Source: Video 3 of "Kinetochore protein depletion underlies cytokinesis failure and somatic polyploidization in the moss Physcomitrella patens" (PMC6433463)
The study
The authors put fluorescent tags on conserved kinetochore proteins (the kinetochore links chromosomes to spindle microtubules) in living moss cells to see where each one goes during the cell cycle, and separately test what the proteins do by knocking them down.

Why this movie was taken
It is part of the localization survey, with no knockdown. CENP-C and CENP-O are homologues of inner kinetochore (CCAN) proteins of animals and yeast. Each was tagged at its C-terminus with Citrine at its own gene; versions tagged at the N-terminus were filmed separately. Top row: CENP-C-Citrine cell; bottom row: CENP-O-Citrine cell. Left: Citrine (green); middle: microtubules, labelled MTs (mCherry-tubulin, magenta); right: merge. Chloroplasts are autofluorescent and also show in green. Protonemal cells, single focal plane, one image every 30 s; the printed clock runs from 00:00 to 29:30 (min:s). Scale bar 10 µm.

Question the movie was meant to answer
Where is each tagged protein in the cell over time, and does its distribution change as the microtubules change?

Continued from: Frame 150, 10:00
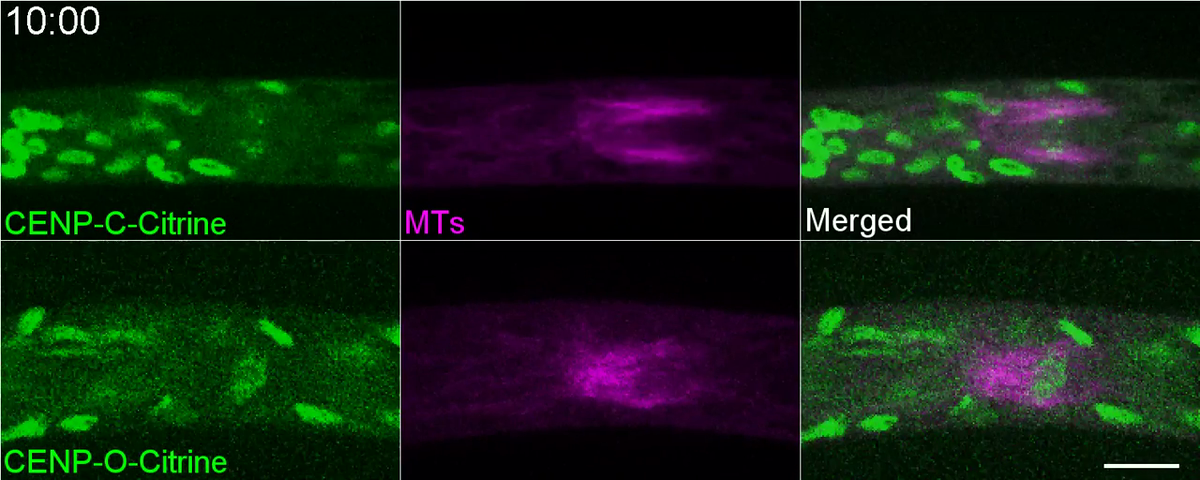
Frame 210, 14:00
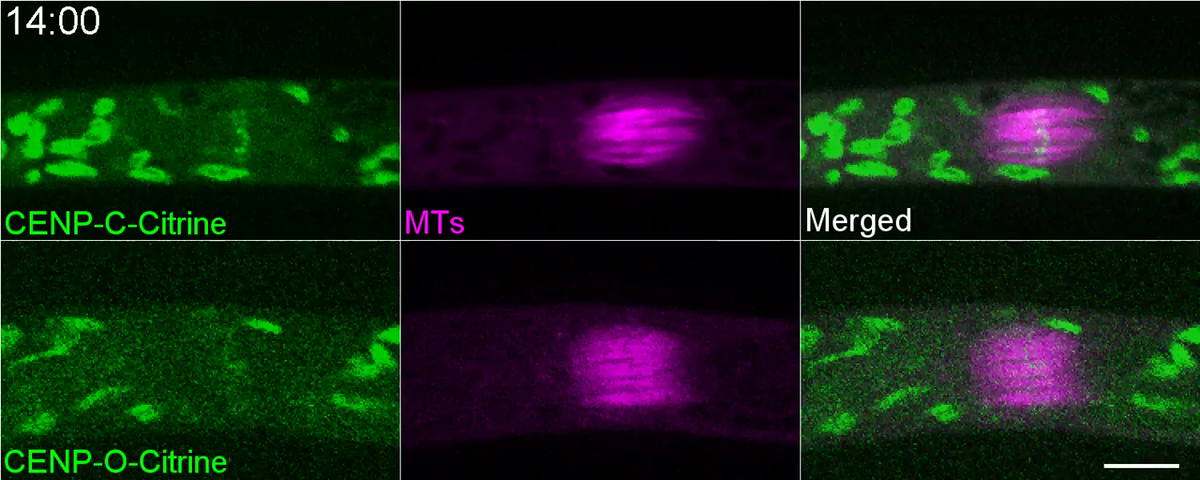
Both cells align their chromosomes and settle into metaphase-like spindles. In the CENP-C cell, scattered dots form a line across the spindle by 11:00, while the splayed bundles close into a compact, two-sided spindle by 12:00. The line slides about 2 µm farther toward the cap side and then stays at the equator, and no sister sets separate. Lasting alignment between opposing fibres strongly supports centromere-bound CENP-C, retained as microtubules reorganise; balanced pulling through kinetochores probably holds it there.

The CENP-O spindle lags by about a minute: its one-sided focus broadens and the opposite half fills in, giving a nearly symmetric barrel by 13:00. Building a second half without centrosomes probably relies on microtubule nucleation near chromosomes and along existing microtubules, plus motor sorting.

The oval CENP-O patch narrows into an equatorial band by 11:30 and moves with the forming plate, as CENP-C does, so it is chromosome-associated. Its excess over the surrounding spindle falls by about half by 14:00 but stays clear, without resolved dots. An N-terminally tagged CENP-O cell shows a similar faint line, whereas KNL2 and CENP-S cells show none, so this is unlikely to be an optical effect. Partial release or bleaching could explain the fading.

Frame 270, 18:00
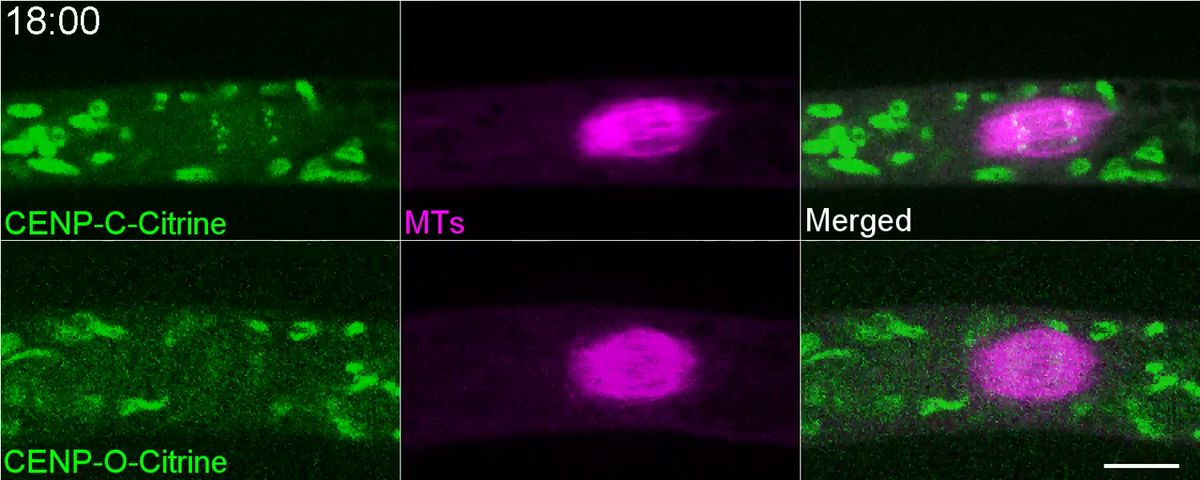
Both cells enter anaphase: sister chromosomes split and move toward opposite poles. In the CENP-C cell, the equatorial line partly resolves into paired dots from 15:00 to 16:30 while the spindle tilts. By 17:00 there are two rows about 2 µm apart, and by 18:00 roughly 6 µm apart. The spindle lengthens from about 15 to 17 µm, so over this first minute elongation and approach to the poles contribute about equally. In other eukaryotes, separase cuts cohesin after the checkpoint is satisfied; the abrupt split after a long alignment fits that. CENP-C staying on both sets, with fibres still spanning the gap, is the strongest evidence here for stable centromere binding.

The CENP-O cell follows within about 30 s. Its equatorial band persists through 17:00, broadens at 17:30 and becomes two bands about 6 µm apart at 18:00, while the barrel rounds and lengthens. CENP-O therefore stays with the separating chromosomes, as CENP-C does. The bands are faint and not resolved into dots, so they could mark centromeres or chromatin more broadly, but they are not just a nuclear pool left behind.

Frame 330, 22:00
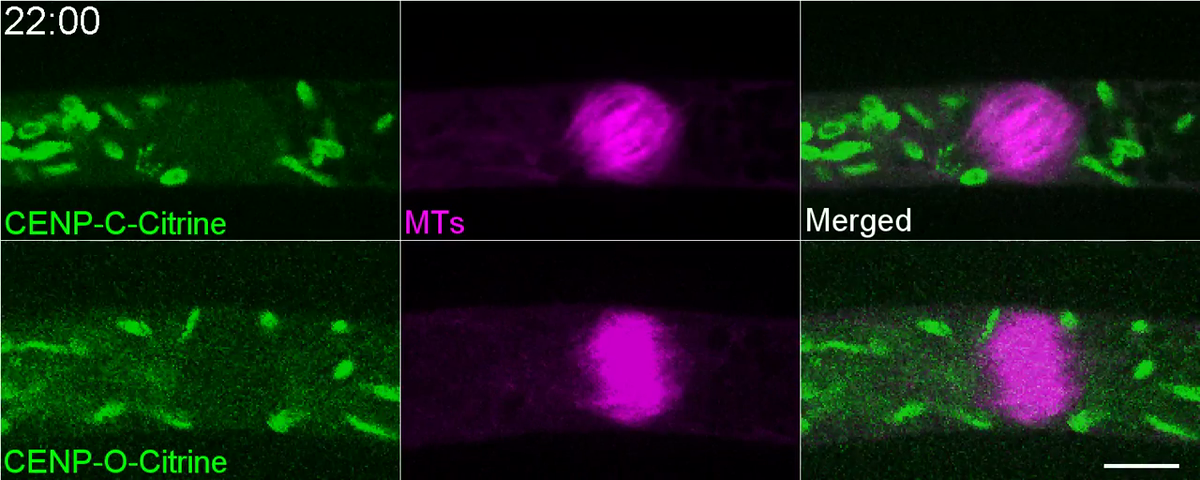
Both cells finish segregating their chromosomes and convert the spindle into a phragmoplast, the plant microtubule array that normally guides vesicles to build the new cell plate. In the CENP-C cell, the two centromere sets separate from about 6 to 13 µm by 19:00 while the spindle stays near 17–18 µm, so approach to the poles now does most of the work, as shortening kinetochore fibres would. Microtubules then clear from the poles and the midzone array shortens and widens, leaving one CENP-C cluster outside it from 19:30–20:00. CENP-C therefore stays centromere-bound without a dense fibre attached. The other set is no longer distinguishable, probably out of focus or beside chloroplasts.

The CENP-O sets separate at the same pace, from 6 to about 9 µm at 18:30 and 13 µm at 19:00, so CENP-O remains on or near the chromosomes to the poles. The cell condenses a dense central array by 20:00, which nearly spans the cell at 22:00. CENP-O is depleted from this phragmoplast; a diffuse patch stays beside it on one side, where the chromosome set had arrived. It thus follows the chromosomes, not the midzone microtubules, still without resolved dots.

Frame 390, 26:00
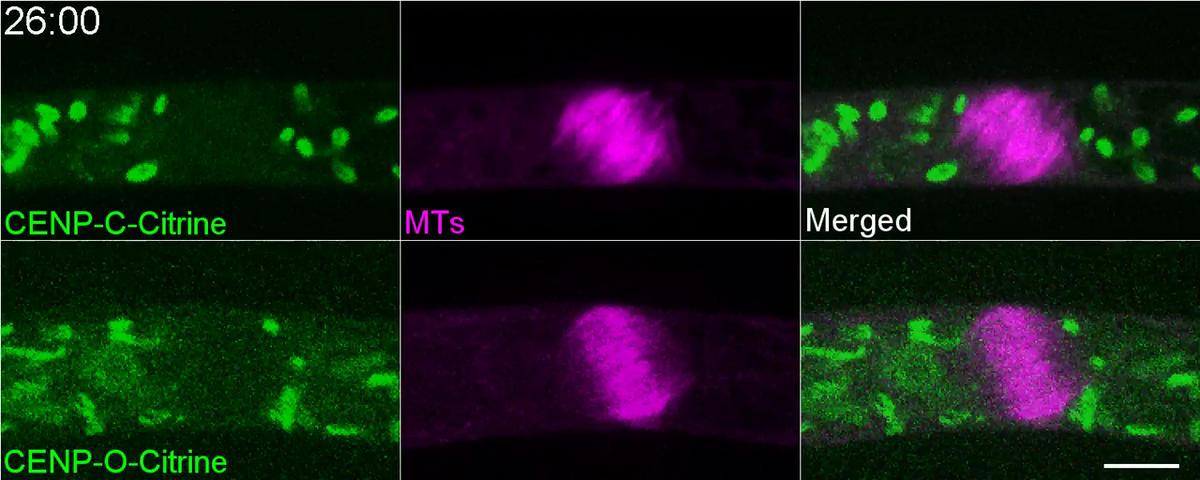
Both cells begin rebuilding daughter nuclei while their phragmoplasts mature at an angle. In the CENP-C cell, the visible centromere cluster loosens from about 4 to 4.5–5 µm across by 24:00, as expected if chromatin decondenses, and moves about 5 µm away from its 22:00 position. Its dots then dim one by one into a faint haze, with several still visible at 26:00. Defocus or bleaching could hide them, but real loss is likely: in a companion recording of N-terminally tagged CENP-C, projected through the cell's depth, the dots also vanish during cytokinesis.

CENP-O rounds up into a grainy patch beside the phragmoplast, clear by 23:30–24:30, which then also shifts away from it. It grows out of the patch left by the arriving chromosomes, so CENP-O may remain on chromatin while more protein is imported into a daughter nucleus. It forms no dots.

Both microtubule arrays tilt. The CENP-O cell's array also dims, perhaps through early disassembly, while the CENP-C cell's array stays dense with splayed bundles. An oblique division plane is common in moss caulonemal filaments, but no cell plate is labelled here.

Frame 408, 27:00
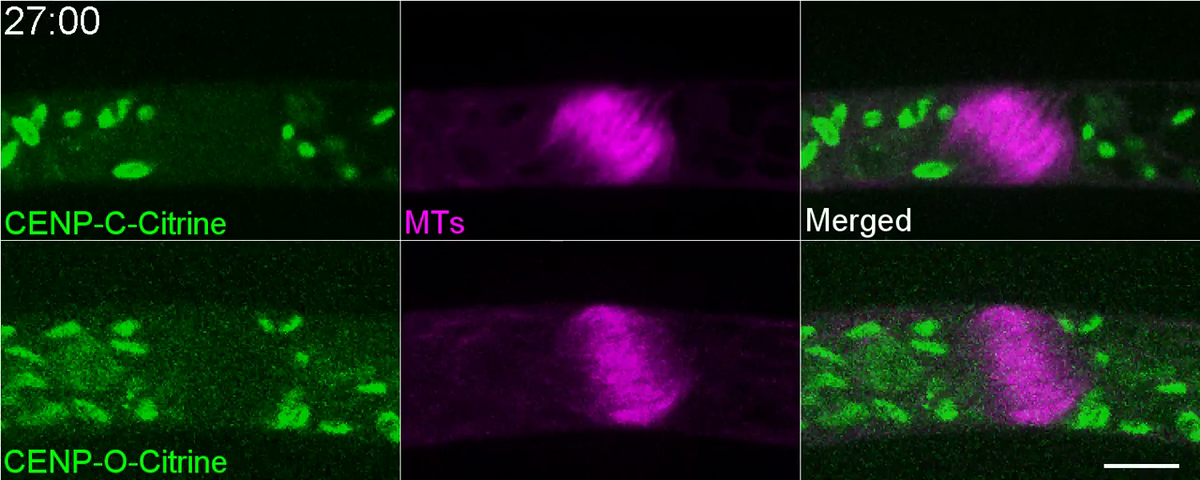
Both cells keep rebuilding daughter nuclei while the phragmoplasts persist between them. In the CENP-C cell, one daughter nucleus now shows as a faint CENP-C haze around a tubulin-poor centre about 3 µm wide, probably a re-forming nucleolus, with a few weak dots along its lower edge at 26:30. The surrounding nucleoplasm still holds about as much tubulin as the cytoplasm, unlike the nucleus before mitosis, so a restored barrier cannot be read from it yet. The haze fits re-import of free protein, which would help mask centromeres. A similar faint patch on the other side of the phragmoplast, among chloroplasts, is probably the sister nucleus that was untraceable after 20:00.

The CENP-O nucleus becomes rounder and better defined and moves roughly 3–4 µm farther from the phragmoplast, still without dots. This strengthens the nuclear import reading.

The CENP-O cell's phragmoplast thins inside while its ends near the side walls stay brighter. Older central microtubules probably disassemble first, as in other plant phragmoplasts. The CENP-C cell's array stays dense, its oblique bundles more distinct.

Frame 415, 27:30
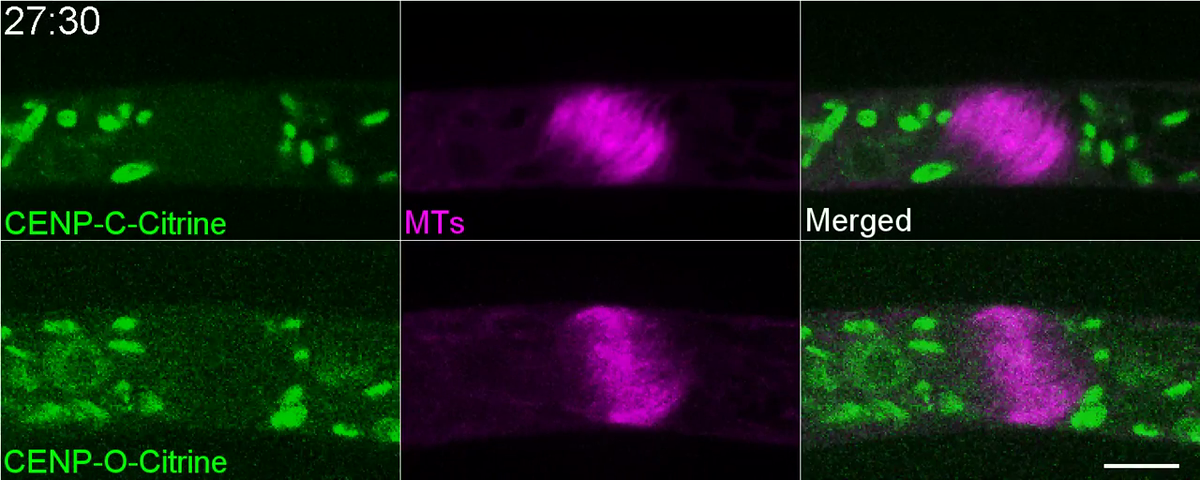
The CENP-O daughter nucleus is regaining its interphase layout. Its grainy CENP-O signal surrounds a darker, rounded centre about 3 µm across, a contrast already hinted at 26:00 and plainer now. This matches the weaker, nucleolus-like centre before mitosis, so a nucleolus is probably re-forming and excluding the protein, although a small focus change could also sharpen it. A second diffuse CENP-O patch, beyond the phragmoplast among chloroplasts, is now easier to see and is probably the sister nucleus. Neither shows centromeric dots.

The same cell's phragmoplast narrows through its upper and middle parts, while its lower end stays broad and a bright rim remains at the upper side wall. This continues the inside-first loss of microtubules, now uneven between the two ends.

In the CENP-C cell, the tubulin-poor, nucleolus-like centre persists with a few faint specks around it, too weak to assign to centromeres. Its phragmoplast remains dense, so disassembly there still lags.

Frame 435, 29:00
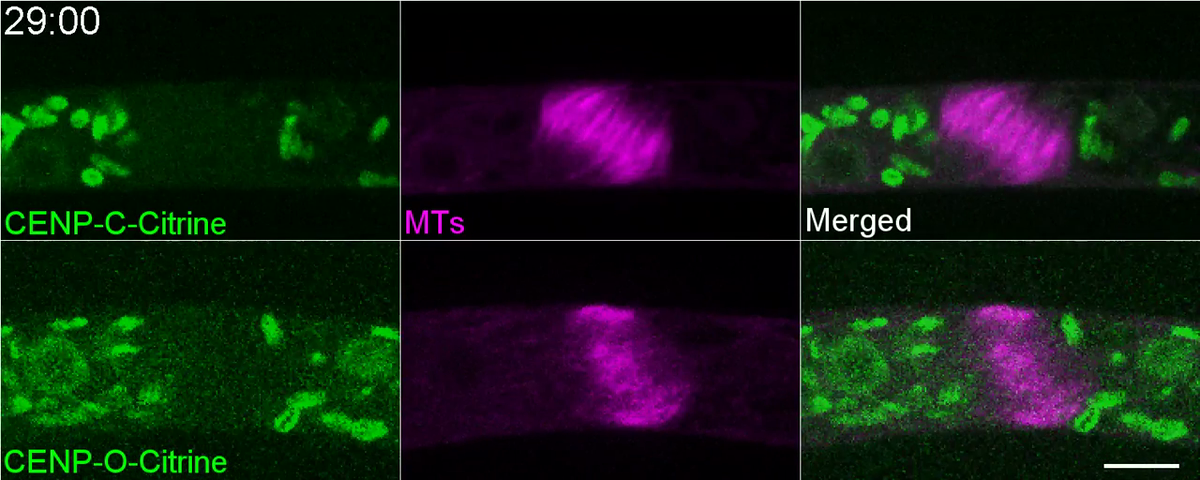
Both cells move their daughter nuclei away from the division site while rebuilding an interphase layout. In the CENP-C cell, the nucleus I followed earlier retreats roughly 3–4 µm, its faint CENP-C haze surrounding the nucleolus-like centre. Its sister becomes recognisable across the phragmoplast as a weak, rounded ring of CENP-C around a tubulin-poor centre. Both nucleoplasms still contain tubulin, so its re-exclusion is slow here. Neither shows clear centromeric dots; CENP-C may have left the centromeres, or be too dim, masked or out of focus.

In the CENP-O cell, the sister nucleus sharpens into a rounded, grainy patch, so import appears to proceed in both daughters. The followed nucleus is now clearly darker in tubulin than the cytoplasm, which suggests its envelope again acts as a barrier. The sister withdraws by a few micrometres, probably moved by microtubule motors, though the force is not visible here. CENP-O remains without dots.

The CENP-O cell's phragmoplast keeps dimming and thinning through its middle, leaving the bright end at the upper wall more isolated. The CENP-C cell's array splits into sharper oblique bundles with darker gaps, perhaps the start of thinning, but it remains dense.

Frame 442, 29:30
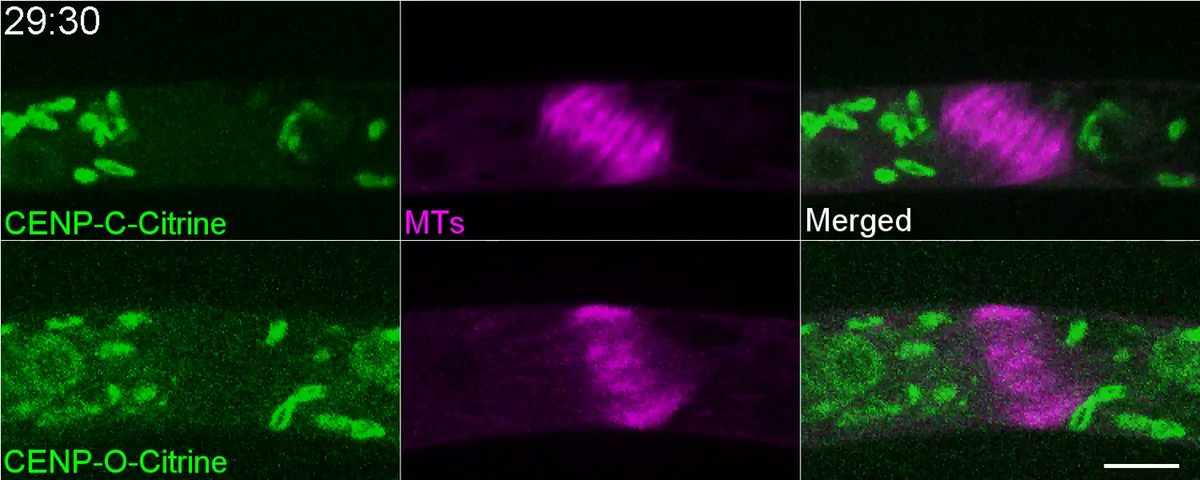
Both cells continue late cytokinesis, with small changes in this last 30 s. In the CENP-O cell, the followed daughter nucleus moves little, and its grainy signal forms a clear ring around the nucleolus-like centre. Its sister retreats another 1–2 µm from the phragmoplast, so the two nuclei are moved independently. The array's upper rim flattens against the side wall while its middle stays thin, so disassembly remains uneven.

The CENP-C cell keeps dense oblique microtubule bundles. One daughter nucleus still has a faint haze around a darker centre, while chloroplasts now curve around the phragmoplast-facing side of the probable sister.

Over the whole movie, CENP-C moves from a mainly nuclear pool with a few dots to aligned and then separating dots, which supports centromere binding through changing microtubule arrays. CENP-O disperses at envelope opening, but a fraction stays with the chromosomes: it forms an equatorial band, splits into two sets in anaphase at the same pace as CENP-C, and merges into the daughter nuclei. Without resolved dots, that fraction may sit at centromeres or along the chromatin.

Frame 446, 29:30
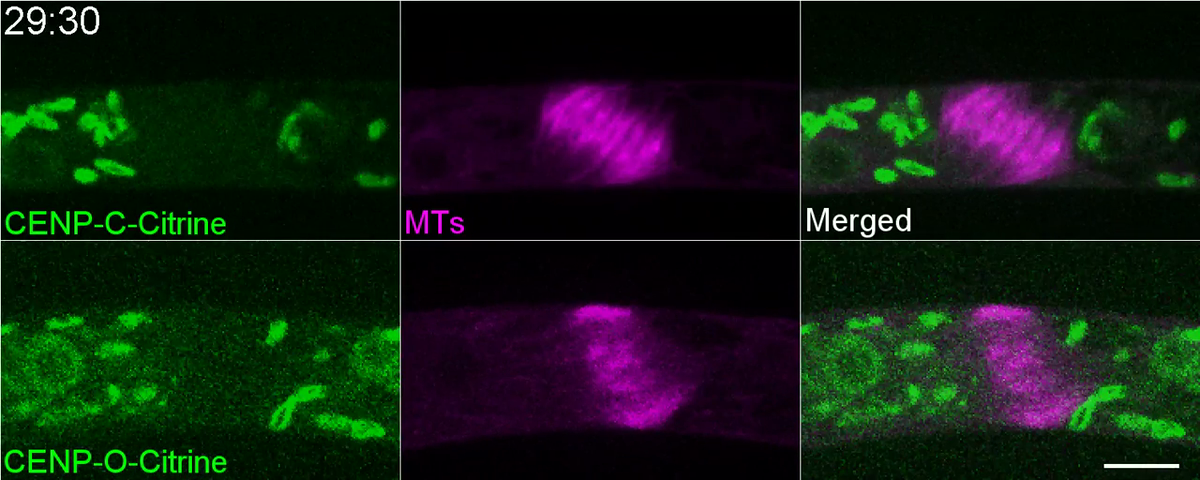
Neither cell has advanced: the clock still reads 29:30 and this last time point is simply held, so no biological time has passed. The stillness of the daughter nuclei, chloroplasts and phragmoplasts therefore does not mean that transport or microtubule disassembly has stopped.

Recording ends with cytokinesis unfinished. Both cells keep a phragmoplast between their daughter nuclei, dense in the CENP-C cell and thinned through the middle in the CENP-O cell. CENP-O has returned to a grainy nuclear pool around a nucleolus-like centre, while CENP-C is only a faint haze without clear dots. The movie supports CENP-C at centromeres through anaphase and for several minutes after, and CENP-O on chromosomes through anaphase.

Whether CENP-C really leaves the centromeres cannot be settled from one focal plane. A companion recording of N-terminally tagged CENP-C, projected through depth, loses its dots during cytokinesis and does not regain them for about three hours, while CENP-A dots are visible in interphase nuclei of another cell. Temporary release of CENP-C is therefore the likelier reading here too.

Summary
Conserved kinetochore proteins were followed as two moss cells built and dismantled spindles without centrosomes. Until about 07:00, closed envelopes kept tubulin out while CENP-C and CENP-O filled the nucleoplasm around a nucleolus-like centre; CENP-C also showed a few persistent dots. The envelopes opened between 07:00 and 09:00: free nuclear protein dispersed, and microtubules reached the chromosomes. CENP-C persisted as dots, which aligned from 11:00 in a spindle that became compact by 12:00, probably held by balanced kinetochore pulling. The CENP-O cell's one-sided microtubule cap grew into a lopsided spindle, then a symmetric barrel by 13:00, with a CENP-O band at its equator.

Both proteins split into two sets, CENP-C by 17:00 and CENP-O by 17:30–18:00, and the sets reached about 13 µm apart at 19:00. The spindles lengthened by 2–3 µm, so approach to the poles did most of the later work. Phragmoplasts formed around 20:00; in other plant cells these guide vesicles to the new cell plate. CENP-O patches rounded into daughter nuclei from about 23:30, and CENP-C dots dimmed into a weak haze by 27:00. At 29:30 both phragmoplasts remained, the CENP-O cell's thinner.

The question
Largely answered. CENP-C is mainly nuclear before mitosis, with a few candidate centromere dots, then marks aligned dots (11:00–14:00) and separating sets (17:00–19:00). One cluster outlasts the loss of nearby fibres (from 20:00), so binding appears independent of the surrounding microtubule array. Its dots fade between 24:00 and 27:30. N-terminally tagged CENP-C also loses its dots during cytokinesis in projections through depth, so temporary release is likely.

CENP-O is nuclear, and most of it disperses at envelope opening, but a faint fraction follows the chromosomes: a patch from 09:30, an equatorial band from 11:30 to 17:00, and two sets that separate at CENP-C's pace from 17:30 to 19:00. It then continues into the daughter nuclei. It is absent from the phragmoplast, so it follows chromosomes and nuclei, not microtubules. No dots are resolved, so whether it sits at centromeres or along chromatin remains open, with one cell per protein, one focal plane and dim signal.

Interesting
1. Both nuclei move about 4–5 µm toward their microtubule-rich sides by 06:00, and the chromosomes shift a further 7–9 µm the same way between envelope opening and 12:00. Much of the division site's offset thus arises while the spindle forms from the cap side. The movement is clear, its cause uncertain. Test: perturb microtubules, actin or candidate motors before and after envelope opening and map the division planes.

2. The CENP-O cell's microtubule cap precedes its lopsided spindle. It could act as a local organiser; confidence is moderate, from one cell, although a prophase cap is known in moss caulonemal cells [PMC9072379]. Test: image γ-tubulin and growing microtubule ends, and ablate the cap before envelope opening.

3. The N-terminally tagged CENP-C cell shows bright dots and little free pool before envelope opening, unlike this C-terminally tagged one. Tag position, expression or cell stage may alter how much CENP-C is bound. Test: compare both tags at matched expression with a CENP-A marker in three dimensions, and use photobleaching to measure the bound fraction. The same lines could show whether CENP-O's faint sets coincide with CENP-A.

